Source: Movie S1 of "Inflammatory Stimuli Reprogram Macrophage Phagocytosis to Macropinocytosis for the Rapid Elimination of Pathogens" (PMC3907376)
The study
The authors treat cultured mouse macrophages with inflammatory stimuli such as interferon-γ, and examine how the cells take up bacteria and beads and what the macrophage protein coronin 1 does in this.

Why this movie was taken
It is the untreated condition of a set of three; the companion movies show cells given interferon-γ or the phorbol ester PMA. The macrophages express coronin 1 fused to EGFP (green, showing where coronin 1 is) and are not activated. The grey image appears to be transmitted light. One panel, 500 frames. The printed clock runs from 00:00:30 to 05:33:10, read as hours:minutes:seconds, which gives about 40 s per frame. No scale bar is visible and none is stated. The caption does not mention added bacteria or beads, and does not say whether the cells are bone marrow-derived or another macrophage line, or whether they lack their own coronin 1.

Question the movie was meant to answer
Where is coronin 1 in macrophages that have not been activated, and does its distribution change over several hours?

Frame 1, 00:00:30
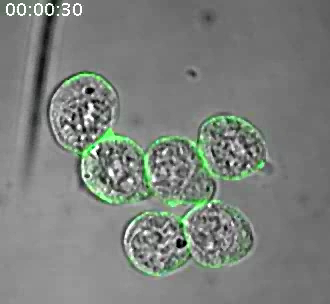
Six unactivated macrophages sit in a loose cluster, holding most of their visible coronin 1-EGFP at the cell cortex, the actin-rich layer beneath the plasma membrane. In other work, coronin 1 forms trimers that associate with both F-actin and the plasma membrane. It is also retained on phagosomes containing live mycobacteria, where it helps prevent their delivery to lysosomes. Macrophages continually remodel this cortex to crawl, ruffle and engulf particles or fluid, so coronin 1's location may indicate which uptake machinery it can serve. This untreated movie provides the baseline for asking whether interferon-γ or PMA moves it.

At this moment, coronin 1 outlines the rounded cells, while their granular, vesicle-filled interiors carry little signal. The rim is uneven: it is faint along parts of the uppermost cell and strongest where neighbours touch. Two adjoining cortices would add their signals there, so brightness alone does not show recruitment to contacts. Denser patches, including a wedge beside the uppermost cell and a spot at the base of a small protrusion on the rightmost cell, are probably folds or ruffles. The lower right cell also has weak signal within a smoother peripheral lobe, perhaps organelle-poor cytoplasm. The dark inclusions in several cells cannot be identified, and one frame cannot show whether any patch is persistent.

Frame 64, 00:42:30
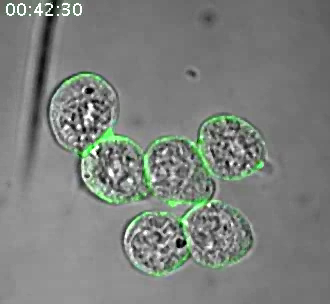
The macrophages keep coronin 1 at the cortex for these 42 minutes. No cell crawls, spreads or visibly takes anything up, and the dark inclusions and larger internal granules hold their places. This supports a stable cortical pool at rest, although single molecules could still be exchanging rapidly within an unchanging rim. Such stillness is unusual for cultured macrophages, so low motility from the imaging conditions could also contribute.

The wedge beside the uppermost cell, the patch under the central cell and the spot at the base of the protrusion all persist. Ruffles usually rise and collapse within minutes, so the earlier suggestion of ruffles now looks less likely than lasting folds or adhesion sites.

The one modest change is in the lower right cell, where granular cytoplasm gradually extends into the smooth lobe and the lobe's weak coronin 1 signal thins. Organelles are probably refilling an organelle-poor region, though a small change in the cell's height or focus could look similar.

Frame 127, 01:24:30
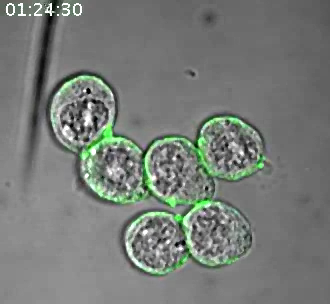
The macrophages still keep coronin 1 at the cortex and hold their positions and contacts, with no visible crawling or uptake and no lasting coronin 1 ring around any internal structure. With no sign of relocation after almost an hour and a half, the resting cortical pool looks stable.

All six cells change together, in two steps. From about 00:58 to 01:00:30 every rim brightens by roughly half and the lower right cell's lobe regains weak signal, while inclusions and granules look unchanged; most of this gain is lost again by about 01:10. By 01:06 the dark inclusions look smaller or broken up, and the uppermost cell's granular mass separates from a smoother cap of cytoplasm. A nearby particle changes with this second step, so one focus shift, seen first in the thinner fluorescence slice, probably explains both better than recruitment, digestion or coordinated organelle movement. The speckled coronin 1 along one side of the uppermost cell's neighbour probably comes from cortex cut at a shallow angle.

The wedge, the patch beneath the central cell and the spot at the protrusion persist, which fits lasting folds or adhesions. A compact patch now stands out where the two lower cells meet, but it could be the existing contact seen at another height. The lobe signal's return also weakens the earlier organelle-refilling interpretation.

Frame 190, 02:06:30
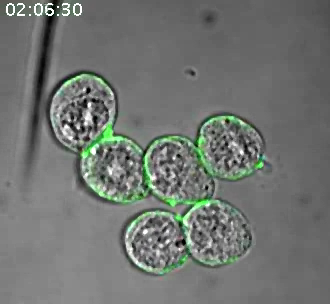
The macrophages do not visibly redistribute coronin 1 over these 42 minutes. It stays at the cortex, the cells keep their positions and contacts, and no internal structure gains a coronin 1 coat. The compact patch between the two lower cells also persists, so it is probably a lasting contact or fold rather than a forming phagocytic cup, which would normally close within minutes.

The cortical pool is nevertheless uneven within single cells. The central cell keeps a clear rim around most of its body but very little coronin 1 at the free tip of its smooth lobe. Differences in expression between cells cannot explain that. A fresh bleb can lack cortex, but in other cells blebs usually rebuild it within minutes, so a stable coronin-poor region, or membrane sloping out of the focal plane, is more likely.

By the last frame rims look somewhat thinner in several cells, and the patch under the central cell looks smaller. A small focus change or bleaching could produce this, so it is not evidence that coronin 1 is leaving the cortex.

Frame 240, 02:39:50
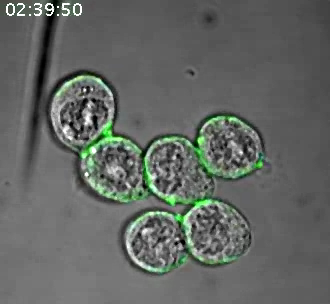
The macrophages keep the same resting arrangement of coronin 1, a cortical pool with no coat around any internal structure, and none crawls or visibly engulfs anything. For the first 30 minutes even the internal granules barely shift, while rims continue to dim slowly in all six cells.

Between about 02:37 and 02:40 all the cells change together: rims broaden, dark inclusions shrink or break up, and speckled coronin 1 becomes more obvious along the side of the uppermost cell's neighbour. The nearby particle changes too, so this is probably another focus shift, back toward the height seen at about 01:10, rather than a sudden cellular response. The patch under the central cell also regains its size, so its earlier shrinkage was probably focus rather than bleaching or loss of coronin 1.

The central cell's lobe tip stays coronin-poor at both heights. That favours a lasting local difference in its cortex over membrane merely sloping out of focus, and its persistence argues against a fresh bleb.

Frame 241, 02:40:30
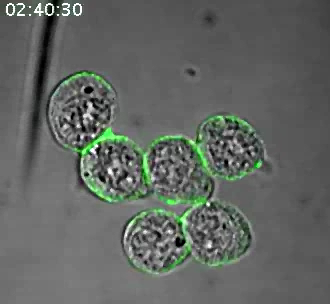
The macrophages keep their cortical coronin 1 pool, and the abrupt change over these 40 seconds is almost certainly the focus jumping back toward the height seen in the first hour, though the match is not exact. All six cells sharpen together, the nearby particle changes too, and the dark inclusions reappear as compact bodies in the same places. They were therefore neither digested nor broken up.

Seeing the cells at two heights gives some sense of the pool's depth. The wedge, the patch under the central cell and the spot at the protrusion's base appear in both, so these are probably folds or adhesions with some vertical extent. The bright spot on the rightmost cell's side facing the central cell largely disappears, so it probably lies at one level. The central cell's lobe tip still has little coronin 1 at its rim.

The lower right cell's smooth lobe and its weak signal also return, so the thinning noted at 00:42:30 was more likely focus than organelles refilling the lobe.

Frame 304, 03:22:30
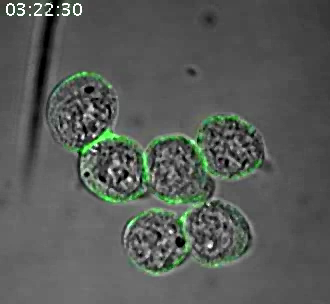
The macrophages still hold coronin 1 at the cortex, with no crawling, no visible uptake and no coat around an internal structure. Rims stay as bright or brighten slightly until about 03:00, then dim in all six cells as pale halos slowly strengthen, so a gradual focus drift is probable.

Within that stable pool, some local concentrations even out. The compact spot at the base of the rightmost cell's protrusion becomes a weaker streak within minutes and by the end is hard to distinguish from the rim, and the patch under the central cell gradually blends into a more even, mottled band. Small folds or adhesions could be flattening, but neither patch can be separated from the dimming shared by all the cells, so a changing view of lasting structures is at least as likely. The dark inclusions stay compact, which only argues against a large shift. The wedge and the cell contacts persist.

The central cell's coronin-poor lobe looks more set apart by the end, with faint signal across its base. Cortex may run beneath a lasting bleb-like bulge, but overlapping membrane could look the same.

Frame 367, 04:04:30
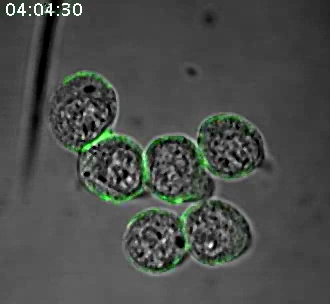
The macrophages keep coronin 1 at the cortex, without crawling, visible uptake or a coat around any internal structure, while details of that cortex shift late in these 42 minutes. The faint coronin 1 line across the base of the central cell's lobe lasts until just before 04:00:30, then is lost within a single 40-second step as granular cytoplasm appears to run into the lobe. In other blebbing cells, old cortex at the base can disassemble as new cortex forms under the bulging membrane, but this lobe's tip gains little coronin 1, and so sudden a loss may partly come from video compression. The lower right cell's smooth lobe also becomes less distinct, and pale halos strengthen around several cells, so focus drift is the more likely explanation.

The patch beneath the central cell is compact again, so its earlier blending into the rim was not lasting flattening. Rims dim in all six cells, most in the rightmost, by roughly 40%, and the spot at its protrusion base can no longer be seen. The wedge dims less and stays brightest. Drift or bleaching could explain this without coronin 1 leaving the cortex.

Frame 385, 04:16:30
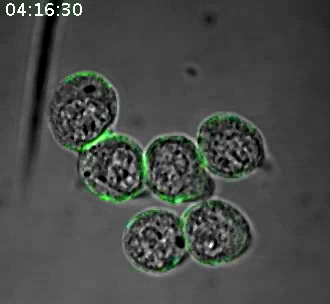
The macrophages make no clear change in these 12 minutes. Coronin 1 stays at the cortex, with the wedge, the contacts between neighbours and the compact patch beneath the central cell all in place, and no internal structure gains a coat. The dark inclusions stay where they were, and no cell crawls or visibly takes anything up.

The central cell's lobe is the useful test. Its tip still gains little coronin 1, and only a faint mottled signal remains near its base. A bleb rebuilding its cortex should normally have filled in by now, so this weakens the idea that the line across the base faded because cortex was being replaced at the tip. A coronin-poor region seen at a slightly different height remains more likely.

The uppermost cell's granules look a little more set apart from its smoother peripheral cytoplasm, as they did during an earlier focus shift, so this need not be organelle movement.

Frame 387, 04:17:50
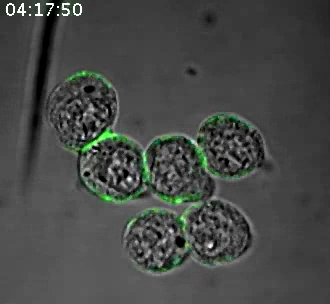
The macrophages keep coronin 1 at the cortex, and what changes here is almost certainly the height being viewed. At 04:17:10 all six cells gain pale halos and their coronin 1 breaks into a thinner, spotty outline. Forty seconds later most of this reverses, too fast and too synchronously for six cortices to dismantle and rebuild.

The excursion is informative about the central cell. A dotted coronin 1 line reappears across the base of its lobe, then goes again, while the lobe's tip stays coronin-poor. The line's fading by 04:04 was therefore more likely a change of level than cortex disassembling. The patch beneath this cell nearly vanishes and returns, so its depth is limited; the wedge stays visible throughout.

The uppermost cell's granules briefly form a sharply bounded mass, then spread almost to its edge, probably because its contents are layered by height. The lower right cell's weaker free rim by the end could also reflect a slightly different resting focus.

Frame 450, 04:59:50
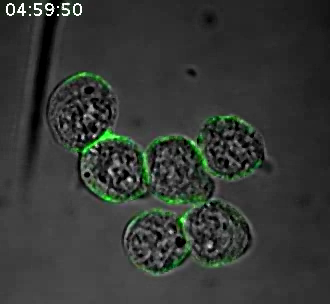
The macrophages keep coronin 1 at the cortex, and between 04:18 and 04:24:30 all six show fuller, more continuous rims as their pale halos fade. This joint recovery is probably the focus settling rather than coronin 1 being recruited. Four of the six rims regain about the brightness they had when the movie began, so bleaching probably contributed little to the earlier dimming. The lower right cell's free rim and weakly labelled lobe return with it, so neither had really lost coronin 1. Over the next 35 minutes no cell crawls, visibly engulfs anything or forms a coated internal structure, but rims dim in all six cells, the lower right lobe weakens again and halos regrow, as focus drifts once more.

The rightmost cell's spot at the protrusion base reappears with the shared recovery and weakens with the shared dimming, so the flattening suggested at 03:22:30 is now doubtful. The central cell's rim now reaches further along its lobe's underside, while the outer edge stays coronin-poor. The poor region is therefore smaller than it looked at the other level, and cortex rebuilding there remains unproven.

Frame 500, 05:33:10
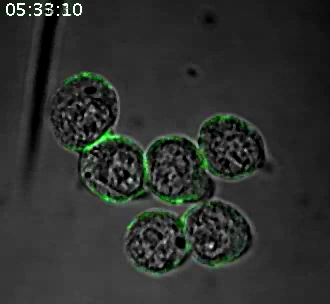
The macrophages end the movie as they began it, unactivated and with coronin 1 at the cortex. Over five and a half hours no internal structure gains a lasting coat, and no cell crawls or visibly engulfs anything. This stable location is the baseline for the interferon-γ and PMA movies. It does not show what coronin 1 does during uptake, since no cargo is seen entering these rounded, unusually still cells.

The changes in this last half hour are gradual and shared. Pale halos strengthen, rims thin, and granules separate from smoother cytoplasm in the uppermost, central and lower right cells, so slow focus drift is more likely than a cellular response. Coronin 1 recedes from the underside of the central cell's lobe while the patch beneath that cell becomes compact again, so the extension noted at 04:59:50 was probably also a matter of viewing height. The patch between the two lower cells becomes more diffuse, but the wedge and contacts persist. The cortical pool therefore looks stable in place, though its molecules may still exchange.

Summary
Macrophages keep an actin cortex beneath the plasma membrane for moving and engulfing, and in other work coronin 1 binds both F-actin and membrane. In these six unactivated cells, coronin 1-EGFP marks the cortex from 00:00:30 to 05:33:10, while visible signal over the granular interiors stays at a few percent of the rim or less. The wedge beside the uppermost cell and the contacts between neighbours persist throughout. The cells stay rounded and in place, and none visibly crawls, engulfs anything or forms a lasting coronin 1 coat around an internal structure.

Most apparent changes are shared by all the cells and reversible, so focus is the likely cause: brighter rims at about 01:00:30 and changed granules by 01:06, broader rims at 02:38–02:40, abrupt sharpening at 02:40:30, and a brief excursion at 04:17:10. Between these, rims dim slowly together. They largely recover by 03:00 and again by 04:24:30, so focus drift probably accounts for more of the dimming than bleaching does. The central cell's lobe and the small patches look different at different heights, so their remodelling is unproven. The cortical pool is stable in place, but its molecules may still exchange.

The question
In unactivated macrophages, coronin 1 is mainly at the cell cortex, and it does not move to another visible compartment over five and a half hours. The movie answers the location clearly: 00:00:30, 03:22:30 and 05:33:10 all show labelled rims and weakly labelled interiors. It answers the question of change only partly. Focus shifts (02:40:30, 04:17:10) and slow dimming hide small redistributions, and a weak cytosolic pool or brief vesicle coats between frames could be missed. Six cells in one field, with unknown fusion-protein level, limit generality. In the companion interferon-γ movie, most of the cells examined start with similar rims but gain strong interior signal over two to four hours, so relocation on that scale would have been seen here. Neither movie alone shows coronin 1's role in uptake.

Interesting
The central cell's lobe tip stays coronin-poor at every height viewed. Ordinary blebs rebuild cortex and retract within a few minutes (PMC4632591), so it could be a stalled bleb or a stable cortical domain lacking coronin 1. I am moderately sure of the deficit, but not of its cause. Z-stacks with F-actin and membrane markers would show whether cortex or only coronin 1 is missing.

Coronin 1 stays bright at the wedge as free rims fade, while the contacts fade by varying amounts. Adhesion might retain it, but overlapping cortices and a wedge bright enough to saturate the display could explain this, so confidence in enrichment is low. Mixing labelled with unlabelled cells and normalising to a membrane dye would separate these, and FRAP would measure exchange.

The cells barely move, and their inclusions hold position for hours. I am confident of the stillness. The interferon-γ-treated cells are similarly round and still yet redistribute coronin 1, so stillness alone does not mean lost viability; poor adhesion, cooling or light stress may be shared across the set. A viability dye, temperature control, lower light and a bead-uptake challenge would test whether this is a healthy resting baseline.

